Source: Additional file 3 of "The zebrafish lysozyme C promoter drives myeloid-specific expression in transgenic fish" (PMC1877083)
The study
The authors made transgenic zebrafish in which regulatory sequence from the lysozyme C (lysC) gene, previously described as expressed in macrophages, drives a fluorescent protein. They follow the labelled cells in living embryos, larvae and adults, and test which cells they are and how they behave.

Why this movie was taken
It is part of the basic description of labelled cells in the posterior intermediate cell mass (ICM), a blood-forming region towards the tail. The animal is a living, untreated lysC::EGFP larva at 52 hours post fertilization. Green is EGFP made under the lysC promoter; there is no other fluorescent marker. A blue dot added by the authors initially points out one cell to follow. Single panel; each frame is a summed confocal Z-stack, taken every 30 s for 37 min, with a clock in minutes printed on the frames. No scale bar is given.

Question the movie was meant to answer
How do individual labelled cells in this region behave over time, and what does the marked cell do?

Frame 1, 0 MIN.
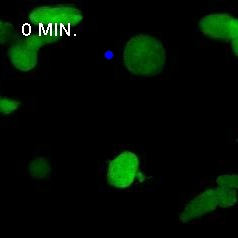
The posterior ICM is a blood-forming niche in the ventral tail, where blood precursors and young leukocytes sit among vessels and stromal cells that are unlabelled here. EGFP reports cells that have switched on the lysC promoter, which drives an antimicrobial enzyme gene of myeloid cells. Other work places lysC expression in both macrophages and granulocytes, so the reporter alone does not settle which these are. Such cells may rest, crawl through tissue by actin-driven protrusion, or still divide, and with no wound or infection the movie probes their baseline behaviour.

The population is already mixed in shape and EGFP level. Several cells are elongated, as crawling or tightly confined leukocytes often are, and one strongly expressing cell extends a small knobbed process ending in a fine thread, suggesting active membrane remodelling. The marked cell differs: it is large, nearly spherical, without visible protrusions, and only moderately bright. Its even signal fits soluble EGFP filling the cell, with no nuclear outline to read. Such rounding could be preparation for mitosis, when cells loosen their adhesions and stiffen their cortex, but a resting or loosely attached cell would look similar. One frame cannot distinguish these.

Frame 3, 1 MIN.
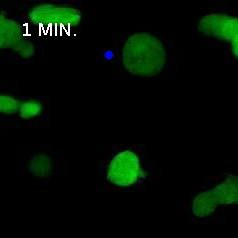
Several lysC-expressing cells are reshaping within a minute, as amoeboid leukocytes do, while the marked cell stays round and in place. The clearest case is the cell partly in view below the upper group. It first sends out a thin, dim process, which then swells into a bright lobe joined to the body by a narrow neck. Cytoplasm carrying EGFP has probably flowed forward through a tight gap, pushed by actomyosin contraction behind. The hourglass shape resembles cytokinesis, but the thin process came first, favouring squeezing; a second cell entering is also possible.

Above it, a rounded lobe and its side arm withdraw as the labelled mass shifts away from the marked cell, though cells may overlap in the summed stack. In the elongated pair beyond the brightest cell, a tapered end retracts into a blunt lobe. The brightest cell loses its thread and shortens its knobbed process without moving, so remodelling need not produce migration. The marked cell's immobility is therefore its own state, still compatible with either rest or mitotic rounding.

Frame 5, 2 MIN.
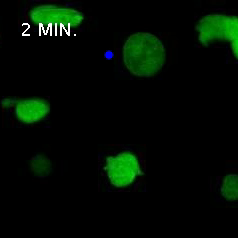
The cell below the upper group completes the squeeze seen earlier. As its front lobe swells, the rear portion shrinks, leaving a small, dim bulb on a thin tether. This one-way transfer argues against cytokinesis, which normally gives two similar daughters, and fits cytoplasm driven through a constriction with the rear pulled in last, probably by myosin contraction. A pointed process at its leading end appears and is gone within about 30 s.

Other labelled cells are also moving. The labelled mass above it thickens its remaining arm into a blunt lobe and then leaves view within about 30 s. The lower elongated cell draws back to a rounded end at the field's edge. In the bright group beside the marked cell, a blunt lobe spreads into a ragged, hooked front, probably a new actin-rich protrusion. The brightest cell grows small projections on the side opposite its shortening process, so it probes without a settled front.

The marked cell stays round and stationary. Its faint mottling is too variable to show chromosomes or a nucleus, so rest and mitotic rounding both remain possible.

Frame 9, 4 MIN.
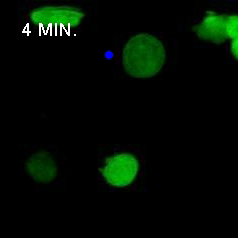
The squeezing cell finishes pulling itself together and then leaves the imaged volume. Its rear bulb is drawn up the tether and merges into the body, confirming a single cell retracting its tail rather than two daughters separating. The body then shrinks almost in place to a small spot and is nearly gone within a minute. That fits crawling out through the top or bottom of the stack, perhaps across a vessel wall, though no wall is visible. Lysis seems less likely, since no fragments or spreading EGFP appear.

Below it, a dim cell grows in outline, probably by entering the stack; a little tissue drift in depth could aid both changes. The cell at the far edge withdraws from view.

In the group beside the marked cell, the hooked front collapses and is replaced by fresh pointed projections. The brightest cell loses its old process, becomes rounder and keeps only small spikes on the opposite side, with little net movement. The marked cell remains round, without elongation or a furrow, so its state is unresolved.

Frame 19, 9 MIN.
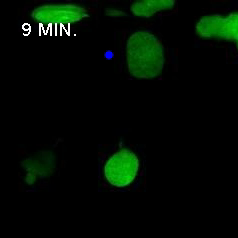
The marked cell has left its stable rounded state and is probably entering anaphase. It stays nearly spherical for several minutes, its sides flatten slightly, and within roughly the last minute it lengthens along one axis while narrowing across it. The flanks are smooth and neither end protrudes, unlike a leukocyte starting to crawl. In other dividing cells, separating spindle poles and relaxing polar cortex elongate the cell before an actomyosin ring constricts its equator. This favours mitotic rounding over rest, though without a furrow or chromosome label division is not yet shown.

Two more lysC-expressing cells come into view at 5-6 min: a dim, slender one that shrinks and fades again beside the upper elongated cell, and a brighter one that settles between the field's edge and the marked cell. Squeezing by this second neighbour seems less likely as the cause, since the marked cell lengthens toward it.

Other cells keep exploring. The brightest cell extends and withdraws a knobbed process, then sends a fine branched one from another side, its body hardly moving. The dim cell near it makes similar knobs in changing directions, while the group beside the marked cell pulls its pointed front back into a blunt lobe.

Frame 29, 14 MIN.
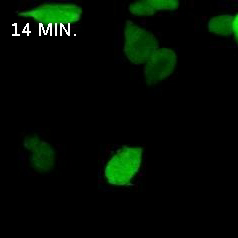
The marked cell divides, confirming that its long rounded phase was mitotic. Within about a minute of elongating it is pinched at the waist, probably by an actomyosin ring, into two lobes of broadly similar size and EGFP level. This differs from the earlier squeezing cell, whose one lobe drained into the other. The daughter nearer the upper group shows an outline roughly a quarter larger by 13-14 min, which may be unequal division or only tilt and depth. The brighter patch between them fits daughters overlapping in the summed stack, and it fades as they move apart.

Constriction is fast; recovery takes minutes. One daughter grows a point at its outer end from about 11 min, and the other stays round until it too tapers at 13-14 min, so both are leaving the mitotic shape and probably rebuilding protrusions. The dim centre in the second daughter may be a re-forming nucleus. They still touch, so final abscission cannot be judged. A cell already expressing lysC can therefore still proliferate here.

Meanwhile the brightest cell broadens its knob into a ragged front, then becomes angular without travelling. The upper elongated cell shortens, then extends tapered tips, first from one end and then from the other.

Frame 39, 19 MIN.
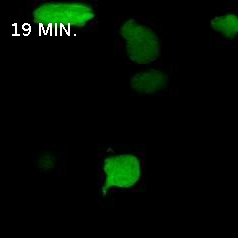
The two daughters separate because one crawls away, less than ten minutes after the furrow formed. By 15 min the daughter farther from the upper group pushes out a dim lobe on its outer side. This lobe enlarges while the part beside its sister narrows and is drawn in, and by about 17 min the cell is a compact oval across a small gap. The sequence repeats the earlier squeezing cell's, so actomyosin contraction probably drives cytoplasm forward here too. A short thread still lies in the gap at about 17 min and is gone by 18 min. It may be the last of the tail or a remaining intercellular bridge; its loss is consistent with abscission, though a thinner link could escape detection. The crawling daughter's total signal is now only about a third of its sister's, so it has probably partly left the stack.

Its sister stays near the division site. Its early point was transient: it rounds up, then grows a blunt lobe facing away, so the daughters regain motility at different times.

The brightest cell rounds up, then within about 30 s extends a thin process and keeps remodelling knobbed projections on that side without travelling. The dim neighbour fades nearly in place, probably by moving out of depth.

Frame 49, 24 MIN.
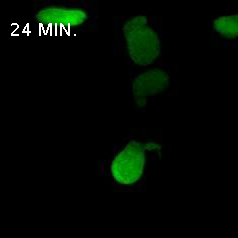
The brightest cell reverses its polarity, trading a spindly process for a broader front on the opposite side. Its old process thins to a thread as the cell rounds up from 21 min, and the last of it is gone by 23 min. Meanwhile, from 22 min, a wide, tapered protrusion emerges facing the daughters, then frays into fine threads. By 24 min its base has swollen into a shoulder with a bent side branch, leaving a smooth, rounded rear. This pear shape suggests actin-driven extension followed by cytoplasm entering the front, with a contractile rear. Its body has advanced only slightly, so commitment to migration is unproven.

Both daughters now protrude away from each other. The one that crawled off shows a brief point at 20 min, then from 23 min pushes out a blunt lobe toward the brightest cell. Its sister's lobe bends and extends a hooked tip before blunting again, its body still in place. Neither has returned to mitotic rounding. Whether the facing protrusions reflect attraction or chance cannot be told. The dim neighbour has gone from view.

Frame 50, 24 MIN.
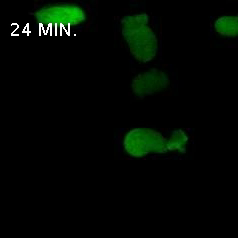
The brightest cell commits to migration: within about 30 s its body moves nearly one body-width, after some 24 minutes of remodelling almost in place. Front and body do not move the same way. The body shifts mostly toward the daughters, into the space its broad front had just occupied, while the bent side branch becomes the leading edge and points sideways. The branch enlarges into a ragged, forked lobe joined to the body by a narrow neck, while the trailing body stays smooth and round. The competing front has probably been absorbed as actin assembly concentrated in the branch, with myosin contraction at the rear pushing cytoplasm toward it. The narrow neck may mark a tight gap in the tissue, as in the earlier squeezing cell. The body's lower signal probably reflects a shift in depth more than spreading, since the whole cell's signal falls while its outline hardly grows; EGFP loss this fast is unlikely.

The daughter that crawled off withdraws the lobe it had aimed at this cell, and the two do not visibly touch. One step toward the daughters with a front turned sideways neither shows nor excludes attraction. Its sister stays in place and broadens its outer lobe into a blunt, squared front.

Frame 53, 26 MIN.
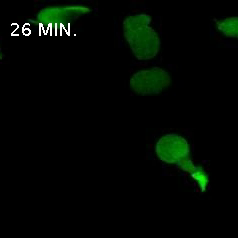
The migrating cell keeps advancing but steers sharply, and its front turns before its body. Within about 30 s the ragged lobe swings from sideways to pointing away from the daughters, bending the neck, while the body moves about half its width. Turning away like this makes sustained attraction to the daughters unlikely. Over the next minute the front compacts into a bright, pointed wedge and the neck straightens and lengthens. The body rounds up and slows. Soluble EGFP should brighten in the summed stack where the cell is thicker, so cytoplasm has probably been pushed into the front. The large round rear has not drained, perhaps because the nucleus resists entering a tight gap.

The daughter that crawled off smooths into an oval, and its total signal nearly doubles, probably because more of it has shifted back into the stack. Its sister keeps a short outer lobe without travelling. The upper elongated cell dims from one end, leaving a long, fine tip there, and trails a thread at the other. Losing about a third of its signal suggests that it is tilting or sinking out of the imaged depth as well as remodelling.

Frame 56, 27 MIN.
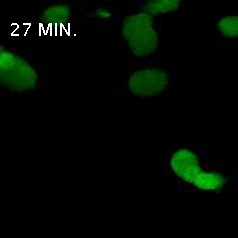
The migrating cell now brings its rear forward, in the order front, neck, body. Its wedge first compacts into a blunt bulb while the round body stays put. The neck then widens, the body tapers into it, and a fine hook appears briefly at the tip. Only in the last 30 s or so does the body advance, by over half its width, narrowing as the front swells into a broad lobe turned sideways again. The rear that had not drained is now emptying, and the evening EGFP signal fits cytoplasm spreading along the cell. Rear myosin contraction probably drives this, and a nucleus may be entering the widened neck, though none is visible.

Two more labelled cells enter: a large one swells into view at the edge within about 90 s, and an elongated one reaches the stationary daughter, touching or overlapping it. Both daughters otherwise change little. The upper elongated cell first loses its long tip, then in the last 30 s both shrinks to a compact oval and dims, so it is probably still leaving the imaged depth. A small separate spot beyond it is probably part of another cell entering the stack, though a shed fragment is possible.

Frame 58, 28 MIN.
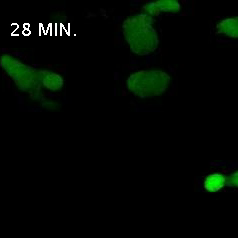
The migrating cell now repeats its squeeze, faster. Within about 30 s the round rear draws up behind the front lobe, while a new extension runs from that lobe to the field edge. Half a minute later only a small, very bright bulb remains, joined by a thin neck to a front leaving view. Most of the rear has moved forward, probably driven by myosin contraction, and the bulb's brightness fits cytoplasm packed into a thick, compact tail.

The large newcomer splits its front. Two dim branches emerge together; within 30 s one swells into a round lobe while the other extends but stays thin. Its bright rear bulb disappears as the body narrows, so contents are probably flowing toward the favoured branch.

The compact oval vanishes in about 30 s, leaving only a barely detectable glow in the same place. Coming after its gradual dimming from one end, this favours a change in depth over being carried off in the bloodstream. The nearby spot also fades, weakening my suggestion of an entering cell. Both daughters stay put; the one that crawled off lengthens slightly.

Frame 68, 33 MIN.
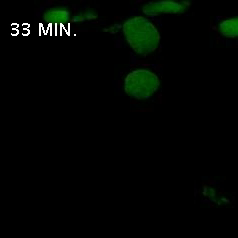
The two migrating cells leave the field within about a minute, while both daughters stay and probe without travelling. The migrating cell's packed tail is all but gone by 29 min, as expected if rear contraction pulled it after a front already outside the field. The large newcomer changes its mind before leaving: by 29 min its swollen round lobe has gone and the branch that had stayed thin has thickened into the new front. Leukocytes elsewhere often choose between competing fronts this way, one pseudopod draining as the other fills. Thirty seconds later only a dim spot remains where that front was, then nothing, so it too probably crawled out of depth.

The daughters now briefly extend toward each other. The one that crawled off raises a small point on the side facing its sister from about 29 to 31 min, then becomes nearly round. Its sister withdraws its outer lobe and tapers toward it by 32 min, then smooths into an oval. They do not touch, so this looks like unstable actin protrusion rather than directed approach, and rounding only about 20 minutes after division hardly suggests another mitosis.

The upper elongated cell's place is refilled at 29-30 min by a compact body, which disappears at 31-32 min and is back by 33 min. Repeated return to one spot fits a single cell moving in and out of depth, though replacement by others is possible. In between, a thin, beaded streak runs from near that place to the stationary daughter; it could be processes of either cell or of a third. Faint fragments near the departed cell's path could be thin processes of a cell entering the stack.

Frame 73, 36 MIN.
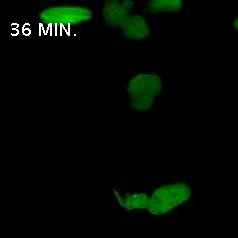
A lysC-expressing cell crawls into the imaged volume near the place where the brightest migrant left, and the faint fragments at 33 min were probably its first processes. It carries a similar total EGFP signal to that migrant, so it may be the same cell returning after about five minutes, but the break in the track leaves this open. By 34 min it has a round rear and several fine spikes ahead. It advances quickly for about a minute, then slows as its front forks. Both branches swell before one is lost, leaving a lobed front with a curved thread. The narrow waist suggests cytoplasm pushed through a gap, probably by rear contraction.

The stationary daughter now seems to begin travelling, about 25 minutes after division. A lobe on its side away from its sister, knobbed at first, enlarges by 36 min as the body shrinks, like the earlier one-way squeezes. An overlapping cell entering the stack could also supply this lobe. Its sister extends a blunt lobe in the opposite direction without advancing, so mutual approach looks still less likely.

The compact cell beyond them brightens and stretches into a smooth spindle, perhaps confined in a narrow space.

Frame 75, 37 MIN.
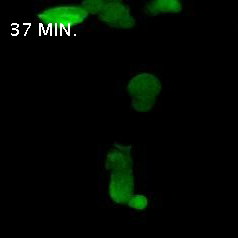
The newly arrived cell turns a corner and squeezes forward in about a minute, with its front turning first and its rear following. The old thread disappears as the front swells into a lobe bent toward the daughters. By 37 min it is a broad column with a ragged, dim tip, while the once-large rear has shrunk to a small bright bulb on a narrow neck. Cytoplasm has probably been driven forward by rear contraction. The front now points at the nearer daughter's lobe, but a gap remains, so attraction cannot be inferred.

The other daughter now shifts away from its sister: its rounded body shrinks and is drawn toward the enlarged lobe, leaving a tapered rear. This supports travel, though the dim extension reaching the spindle-shaped cell could belong to an overlapping cell. Its sister keeps its lobe without advancing.

The marked lysC-expressing cell thus rounded, divided and yielded two daughters that resumed protrusion. The reporter still does not settle their myeloid type.

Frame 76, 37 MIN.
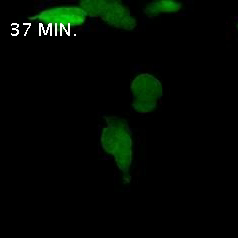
The newly arrived cell completes its squeeze within about 30 s: its packed rear bulb has emptied and the whole cell has advanced by roughly half its length. Only a thin, ragged tail remains behind, probably membrane still peeling off its last attachments after rear contraction pushed the contents forward. The brightest signal leaves the tail and EGFP evens out along a broad body with a side bulge, which fits cytoplasm, and perhaps the nucleus, having cleared the narrow passage. Its total EGFP signal also drops by over a third, so part of the cell has probably moved out of the imaged depth, and the evening cannot all be read as redistribution. A dim, pointed front continues ahead, so protrusion and retraction now run together.

That front comes close to the nearer daughter's lobe but lies beside it without clear contact. The daughter barely responds, keeping its round body and blunt lobe, so attraction remains unsupported. Its sister stays stretched away and still overlaps the extension reaching the spindle-shaped cell, so its travel remains likely but unproven. The spindle-shaped cell extends a fine thread from its far end and blunts the other, and so is not simply held passively in a narrow space.

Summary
The ventral tail's blood-forming tissue holds lysC-expressing myeloid cells that switch between remodelling in place, crawling and dividing, with no wound or infection to provoke them. The marked cell stayed round until about 8 min, elongated by 9 min, and within about a minute furrowed into two broadly similar daughters. Both regained protrusions from about 11 to 14 min. One crawled a short way off by 17 min, and the last visible thread between them was gone by 18 min; its sister stayed near the division site and probably began moving at 36–37 min.

Other cells crawled in repeated cycles: a front extended, a narrow neck formed, contents passed forward and the rear followed. The brightest cell remodelled almost in place for 24 min, reversed its front, then migrated out of the field by 29 min. A cell of similar total signal entered near its exit point by 34 min and squeezed forward by 37 min; it could be the same cell returning. Actin-driven protrusion and rear myosin contraction probably power this, but neither was labelled. Several disappearances and changes in brightness are probably movement in depth.

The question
The movie answers both parts clearly at the level of behaviour. Individual labelled cells are diverse and changeable: some probe without travelling, others migrate in bursts (24–28 and 34–37 min), and one swapped its leading branch at 28–29 min. The marked cell divides: it is round at 0 min, elongated at 9 min, pinched into two similar lobes shortly after, and two separated, protruding daughters are present at 24 and 28 min. A lysC-expressing cell can therefore still proliferate here. It shows only one division, so it gives no rate. Chromosomes and abscission were not seen, and the reporter does not establish whether these cells are macrophages or granulocytes; lyz is used elsewhere as a pan-leucocyte marker [PMC10030509].

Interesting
1. The daughters resumed travel at different times, one within ten minutes of furrowing and the other perhaps after 25. The one that stayed had an outline roughly a quarter larger at 13–14 min, though tilt and depth could produce that. The delay could reflect unequal inheritance, adhesion or local space. The difference in timing is fairly clear, but its cause is unknown and this is one pair. Tracking many divisions with nuclear and actin reporters would test it.

2. Migrating cells repeatedly formed hourglass shapes, with a rounded rear held behind a neck before emptying forward (24–28 and 37 min). The nucleus may limit passage through tight gaps. The shapes are certain, the gaps and nucleus inferred. Nuclear and membrane labels, with labelled vessels and stroma, would show what constricts them.

3. A bright spindle-shaped cell held nearly the same place and orientation from 0 to 27 min, dimming from one end after 24 min. It was lost at 28–29 min, a compact body returned there at 29–30 min, was lost again at 31–32 min, and had regrown into a spindle by 36 min. One cell slipping in and out of the imaged depth is the simplest reading, perhaps within a narrow vessel or tissue cleft, but repeated occupancy by different cells is not excluded. Photoconverting that cell in larvae with labelled endothelium, using a deeper stack, would distinguish these.

